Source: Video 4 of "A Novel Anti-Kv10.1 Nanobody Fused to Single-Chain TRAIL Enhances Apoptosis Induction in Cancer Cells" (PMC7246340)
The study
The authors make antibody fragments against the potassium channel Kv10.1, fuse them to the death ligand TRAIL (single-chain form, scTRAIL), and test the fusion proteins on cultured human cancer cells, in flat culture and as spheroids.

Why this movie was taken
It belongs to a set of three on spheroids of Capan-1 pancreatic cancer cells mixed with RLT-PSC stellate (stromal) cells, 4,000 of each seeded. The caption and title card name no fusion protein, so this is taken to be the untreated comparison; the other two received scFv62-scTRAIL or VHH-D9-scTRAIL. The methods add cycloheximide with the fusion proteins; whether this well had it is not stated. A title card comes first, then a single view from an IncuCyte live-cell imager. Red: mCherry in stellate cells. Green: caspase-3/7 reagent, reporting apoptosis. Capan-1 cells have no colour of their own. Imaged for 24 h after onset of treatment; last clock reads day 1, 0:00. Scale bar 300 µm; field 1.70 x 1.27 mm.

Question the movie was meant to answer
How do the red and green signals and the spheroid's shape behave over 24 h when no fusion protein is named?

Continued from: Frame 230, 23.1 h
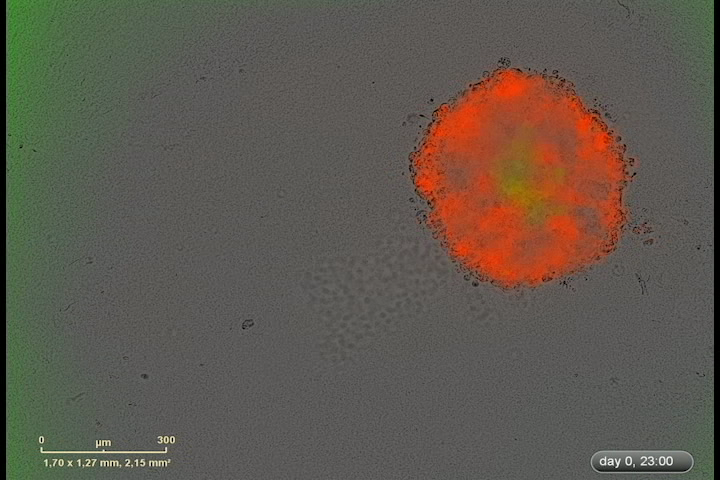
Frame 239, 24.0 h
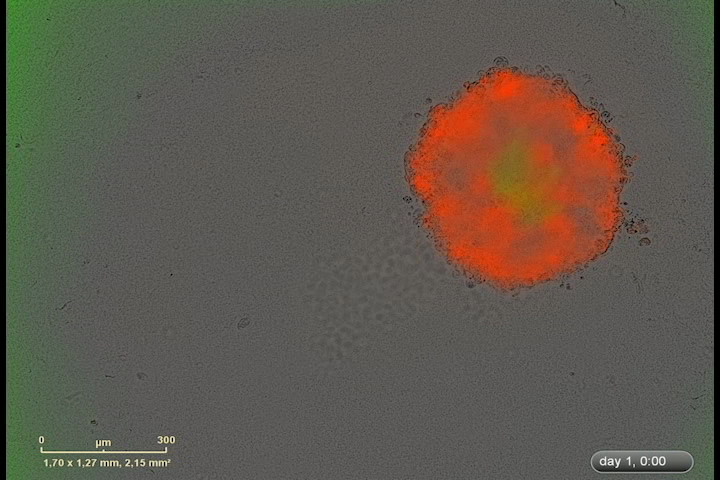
The spheroid ends the 24 h with apoptosis largely confined to its inner region and its tissue intact. Between 23 and 24 h the separate caspase-positive areas blend back into one zone about 220 µm long. The debris softens in the same step, so the patchiness and its loss both probably reflect focal plane rather than cells dying or recovering. The end of the zone that activated later may be slightly stronger, but blur could account for that too. The speck about 30 µm inside the rim is clear again at the spot where it appeared at 22 h, so it is probably a lasting peripheral death.

Over the whole record, caspase activity began as a few spots at 8-9 h and grew slowly from the middle, while dim islands nearer the rim never gave clear signal. That fits a local stress such as limited oxygen or nutrients, with cycloheximide a possible contributor. Stellate cells largely keep their mCherry, so widespread stromal death is not evident; dying Capan-1 cells remain likely but unproven. The spheroid has slowly tightened: its diameter has fallen by about 5% since 5 h, to roughly 540 µm. Stellate contraction or loss of dying cell volume could each do this. Rim cells remain attached and nothing falls apart; the outlying cluster sits close to the rim, its link uncertain.

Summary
Stellate and Capan-1 cells form one cohesive spheroid, about 570 µm across at 5 h. The stellate cells keep mCherry in rim and inner patches; the dim islands are probably Capan-1-rich. A second card calls this the control, so no added ligand should be clustering death receptors.

Cells are first seen at 5 h on the clock, without distinct caspase-3/7 spots. Executioner caspases become active in a few inner cells by 8-9 h, and these foci merge into a central patch about 140 by 90 µm by 13 h. A neighbouring dim island activates at 16-17 h, and the two join into a zone about 220 µm long that keeps brightening until 24 h. Its projected area rises from roughly 5% at 14 h to 13% at 22 h. One speck near the rim, seen from 22 to 24 h, is probably a lone peripheral death.

Limited inner oxygen or nutrients is the likeliest trigger, but unmeasured; cycloheximide, if present, could contribute. Rim cells stay mostly attached, and the spheroid slowly tightens by about 5% in diameter without breaking up.

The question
The movie answers partly: the signals and shape are clear from 5 to 24 h, but earlier behaviour was not seen. Caspase-3/7 signal rises slowly and stays mainly in the inner region, as the 13, 15, 21 and 24 h clock frames show. Stellate mCherry largely persists, although contrast between inner patches softens, and the outline stays rounded while shrinking slightly. Control spheroids can therefore have local apoptosis without visible collapse.

In the companion co-culture movies with VHH-D9-scTRAIL or scFv62-scTRAIL, caspase signal also starts inside, but by 24 h it covers most of the spheroid, roughly 84% and 59% against 15% here, and diameter falls by about 16%. The inner start is thus not peculiar to the control; the extent differs. That comparison assumes similar display settings, and one spheroid per condition cannot show variability. The cause, dying cell type and number of deaths remain open, because projection, scattering and strong mCherry obscure them.

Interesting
1. Apoptosis begins centrally and reaches a second inner island hours later, while dim islands nearer the rim lack clear signal. This could reflect a supply gradient crossing cells' tolerance. The companion control of Capan-1 alone instead shows scattered foci, some near its edge, from about 3-4 h, so stroma or spheroid size may shape the pattern. The pattern is fairly certain, the cause not. Pimonidazole with cleaved caspase-3 on sections, size-matched spheroids and raised oxygen, with and without cycloheximide, would test it.

2. mCherry-rich and mCherry-poor domains persist, suggesting that the cell types have sorted and that Capan-1 islands may be more prone to inner death. Confidence is moderate for domains, low for vulnerability. Labelling Capan-1, clearing and optical sectioning would type the dying cells; blocking E-cadherin would test sorting.

3. A faint cobblestone field without clear mCherry or caspase signal lies beside the spheroid from the first view at 5 h; it shifts away and looks broader by 18-24 h. A similar field lies beside the scFv62-scTRAIL co-culture spheroid. It could be unincorporated Capan-1 cells, as colon cancer lines leave some cells outside their spheroids (PMC5773514), meaning that the spheroid's composition differs from the seeding ratio. Its movement argues against fixed well texture. Confidence is low to moderate. A focus stack, nuclear and keratin staining, and a cell-free well would distinguish these.

